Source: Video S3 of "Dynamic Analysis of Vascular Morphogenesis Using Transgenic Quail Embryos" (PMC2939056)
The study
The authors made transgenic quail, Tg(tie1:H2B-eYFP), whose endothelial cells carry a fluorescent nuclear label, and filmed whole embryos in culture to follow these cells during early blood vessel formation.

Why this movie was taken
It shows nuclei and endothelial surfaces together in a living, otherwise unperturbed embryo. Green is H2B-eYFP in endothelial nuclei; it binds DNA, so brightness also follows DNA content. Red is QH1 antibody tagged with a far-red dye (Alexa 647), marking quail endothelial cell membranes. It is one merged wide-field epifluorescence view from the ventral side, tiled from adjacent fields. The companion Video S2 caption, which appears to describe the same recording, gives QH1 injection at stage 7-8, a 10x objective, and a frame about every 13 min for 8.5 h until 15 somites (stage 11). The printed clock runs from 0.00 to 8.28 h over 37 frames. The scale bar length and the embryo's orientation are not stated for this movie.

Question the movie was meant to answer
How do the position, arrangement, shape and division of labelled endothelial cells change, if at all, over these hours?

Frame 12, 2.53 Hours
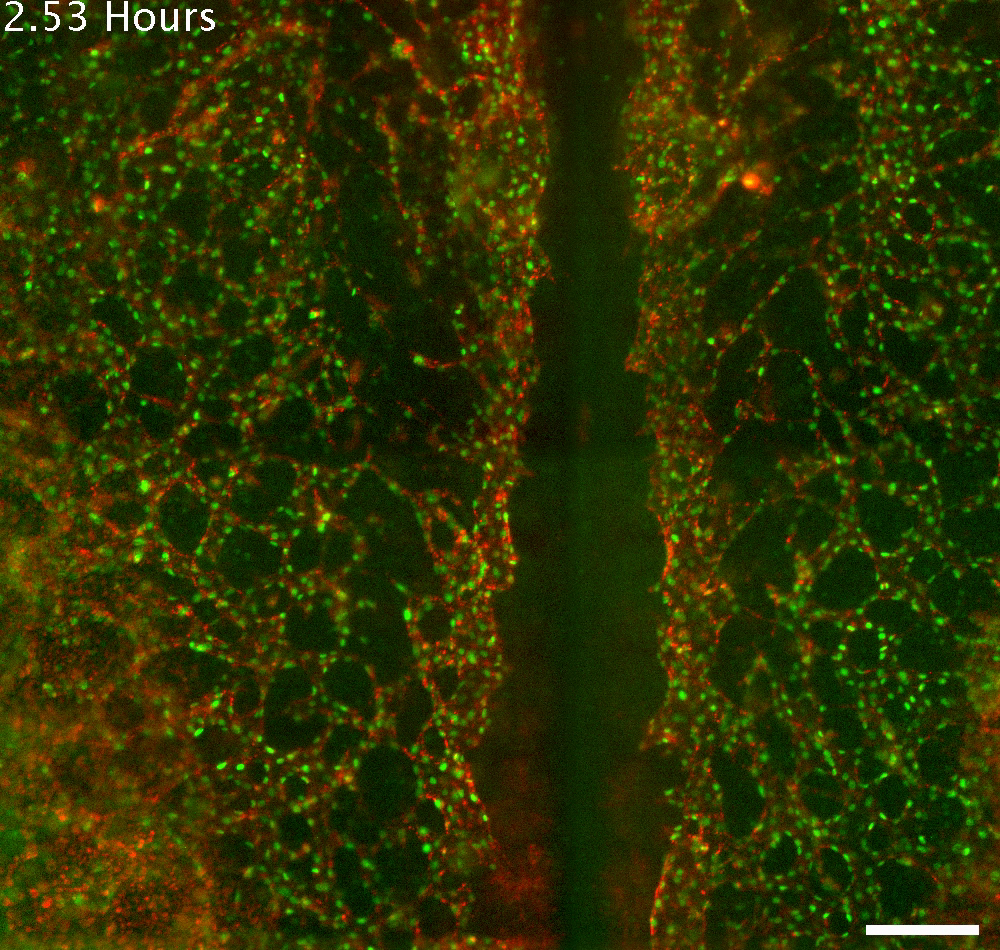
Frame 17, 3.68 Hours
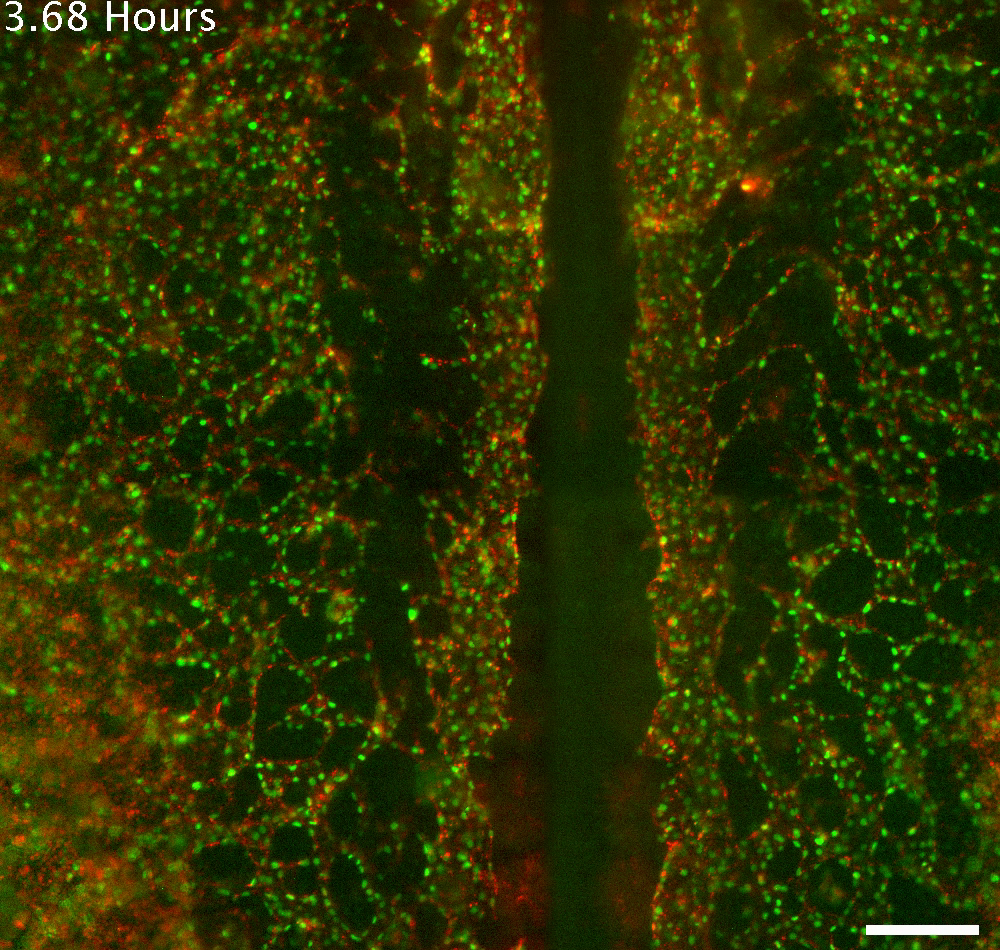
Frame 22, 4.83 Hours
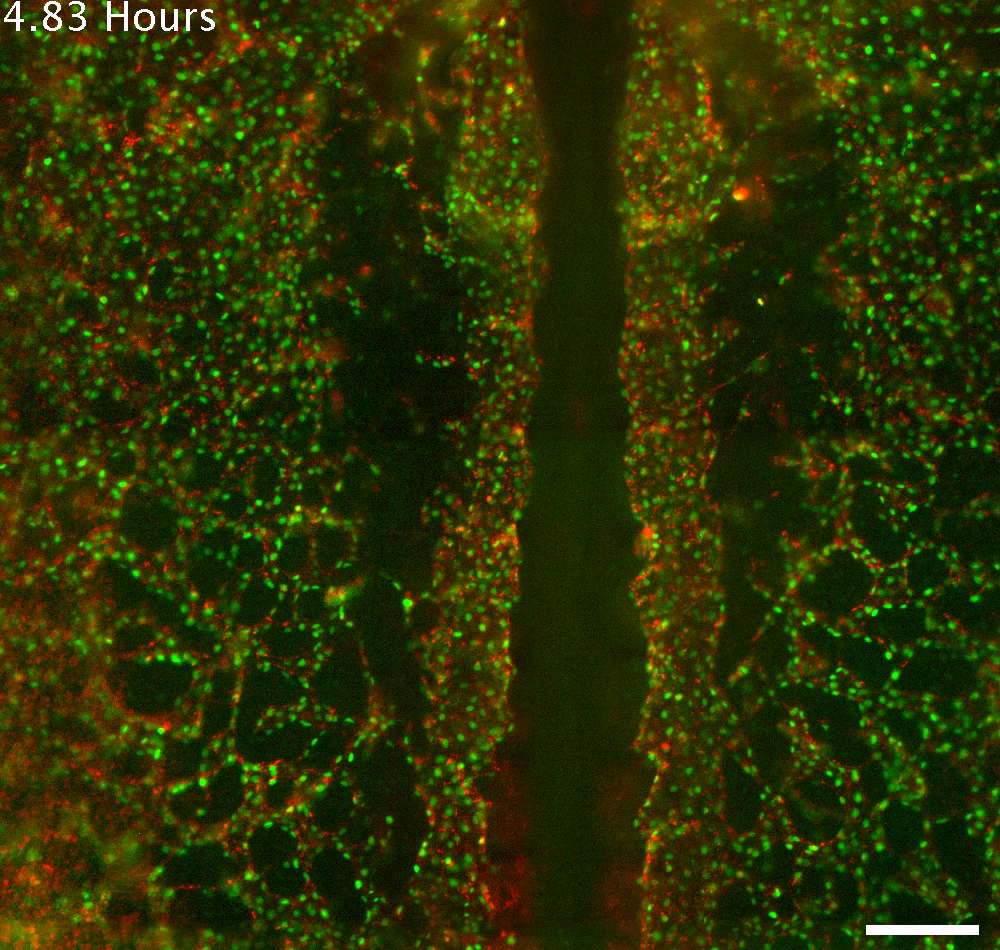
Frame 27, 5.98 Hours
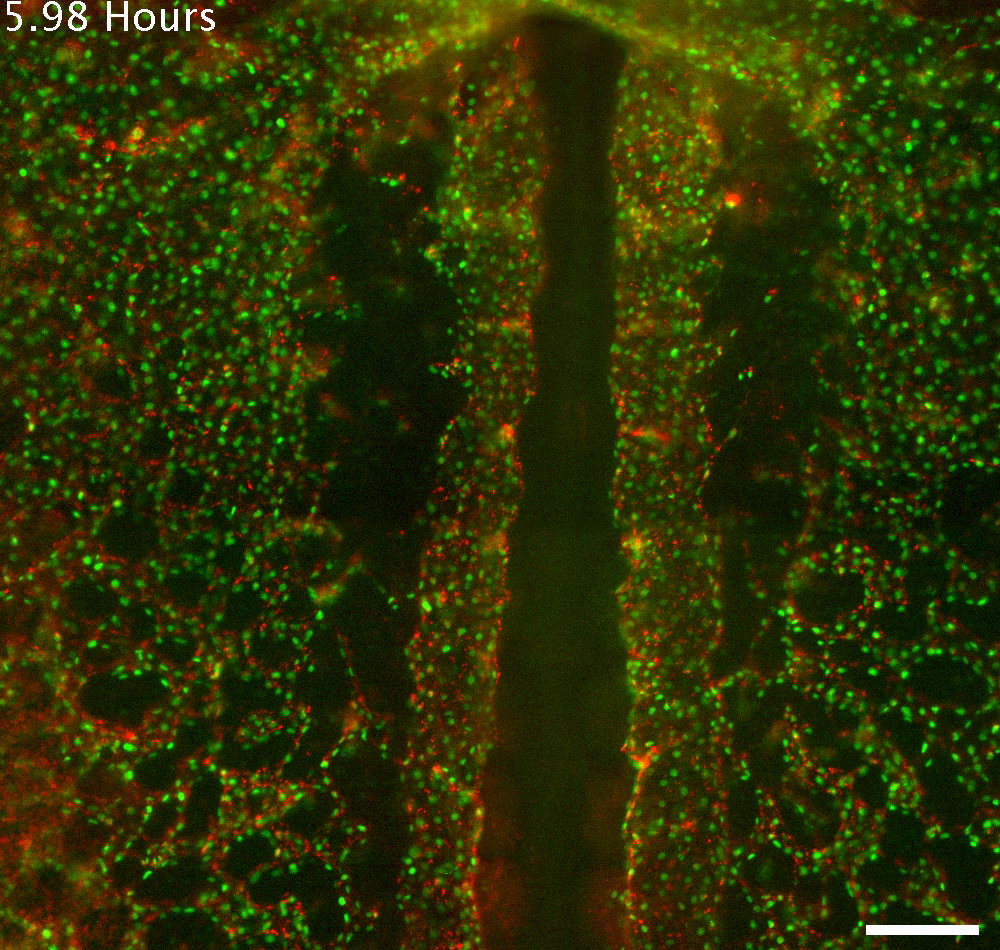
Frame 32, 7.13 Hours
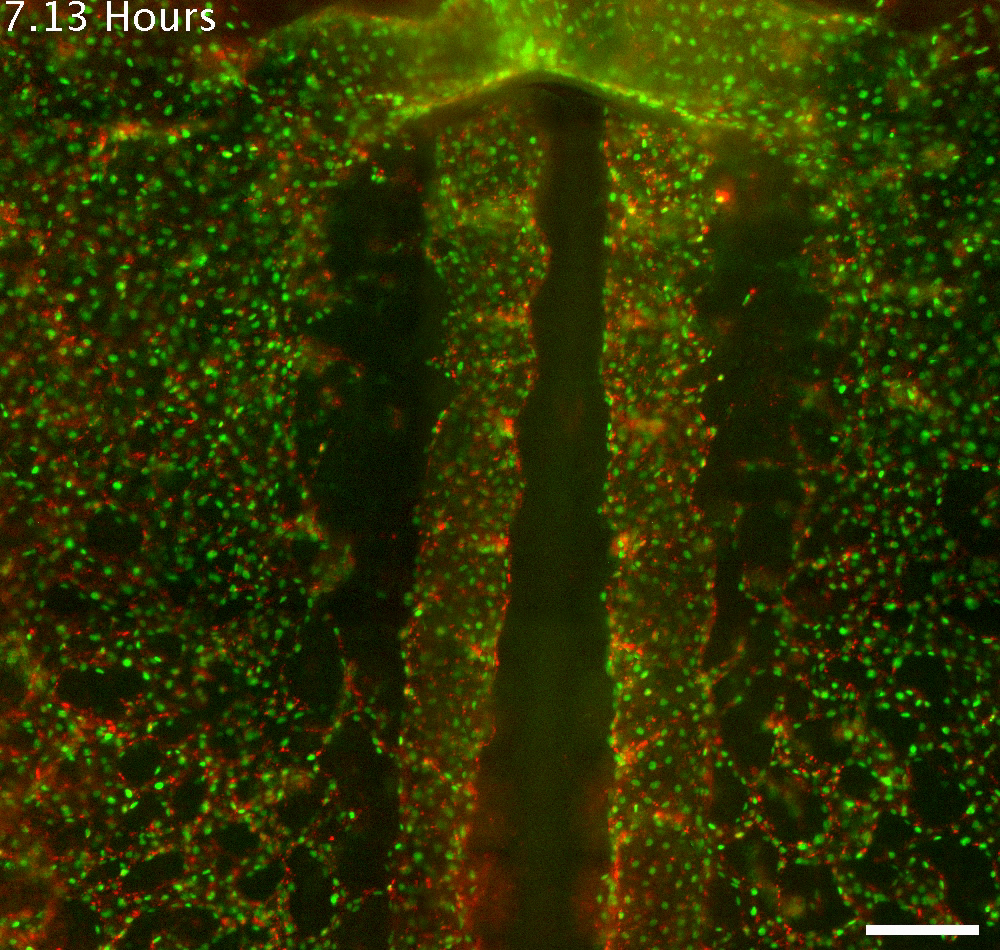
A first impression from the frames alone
Isolated endothelial cells are recruited across the opening strip into the aorta. Seen: after the arched chains break, separate nuclei with short QH1 processes remain in the strip. Earlier notes followed several to the aortic margin, with division on the way, while the plexus moves away laterally. Movement opposite to the plexus is hard to explain by one shared tissue drift. Inference: vessel separation may return former bridge cells to the aorta rather than eliminate them. Crawling and passive pulling by retracting links remain unresolved.

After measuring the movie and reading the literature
Some stranded vessel cells rejoin the main artery
As a clear strip opens beside the embryo's main artery, three of six hand-tracked stranded vessel-lining cells move inward and two of them reach its edge after dividing, while two leave outward, as the authors had already reported.

Early in this movie the forming aorta is tied to the lateral vessel network by oblique chains of endothelial cells. From about frame 18 the chains break and a nearly empty strip opens. The first reader said that stranded cells cross the strip to the aorta while the network moves away. That happens, but for only some of the cells.

Of five isolated cells followed in the right strip, three move medially and two laterally. Two of the medial cells each become two nuclei, and all four daughters reach the aorta's lateral edge by frame 33. The third moves 44 px medially and 48 px tailward by frame 37 and does not arrive. On the left, one dim isolated nucleus never arrives, although a short chain still attached to the aorta shortens into it. These are hand-picked cells in one embryo. No isolated crossing was found in the four other movies opened; S6 shows only attached bridge cells joining the margin.

The test named in advance was landmark correction. A faint red speck in the strip stays within a few pixels over frames 26-37, and the aorta's residual motion is about 4-10 px. One bright cranial body does drift 12 px medially and 18 px tailward, so part of the motion is shared, but not most of it. The network shifts 16-30 px laterally, and the aortic edge stays or recedes.

The second test, depth, cannot be run. The Methods describe collapsing fluorescent stacks by z-projection, and two cells blur for one frame, so 'into the aorta' means only its projected edge.

Mechanism is untested. Speeds rise after the break instead of decaying, which does not look like simple recoil. In the third cell no link exceeded background in six frames, while the same test detected four of five visible links. But it missed one, the cell moved only about 16 px in that window, and its fastest step came as red signal ahead of it rose. Crawling is favoured only slightly.

The source paper already states the result: cells beside somites 1-5 'either enter the aortae or migrate laterally to join the vascular plexus by stage 11, creating an avascular region'. None of its five figures plots these cells singly. In mouse and zebrafish, cells of regressing vessels are known to integrate in neighbouring vessels, and one is shown dividing. What is left is detail: individual tracks, the time of breakage and two divisions on the way.

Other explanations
1. Shared tissue drift as the full account (about 8%): a cranial body drifts -12,+18 px, but strip landmarks and aorta move less than A, B and C, and D and E go the other way.
2. Pulling by retracting links (about 45% of the best explanation): fits paths along former chains and C's late burst; against are the rising speeds and no detectable link on C in frames 26-32.
3. Aortic edge advancing to the cells (about 3%): the estimated edge is flat near x 726 (y 220-300, frames 25-37) and recedes from about 750 to 723 at y 380-440; some automatic edge values jump.
4. Projection artefact, cells passing at another depth (about 20% that arrivals are not true joining): images are collapsed stacks, and A and C each become a blurred disc for one frame.
5. Tracking error at 13.8 min intervals (about 3%): B1/B2 identities and dim D are the least secure; D has steps up to about 20 px.

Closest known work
PMC2939056 (opened, source): nearest. Same cells, same strip, both fates. Left as new: only per-cell tracks, break timing and two divisions before arrival.
PMC4401640 (opened by keyword passages): mouse retina and zebrafish; cells leave regressing segments and integrate in neighbouring vessels, largely without death, and one regressing cell is shown proliferating. Same principle; differs in species and in flow-related pruning with polarity data.
PMC3795766 and PMC8318303 (abstract openings only): zebrafish pruning by cell rearrangement.
PMC10495111 (abstract opening only): dermomyotome cells reaching the zebrafish aorta, a different source.

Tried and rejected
- Automatic linking of strip nuclei: swapped cells near the margin; seeded tracks used instead.
- Template tracking of the red speck from frame 22: wandered with low scores; a local peak search over frames 26-37 replaced it.
- Regional phase correlation of the strip: dominated by the moving cells and stage shifts.
- S2 to S3 matching: best score 0.058; whether they are one embryo is unresolved.
- Gap to the aortic edge in S6: edge jumps, not used.
- First run of the link test returned no output; it was rerun in a lighter form.
- An earlier draft said C moved with no visible link for frames 26-37; the link test narrowed this to 26-32.

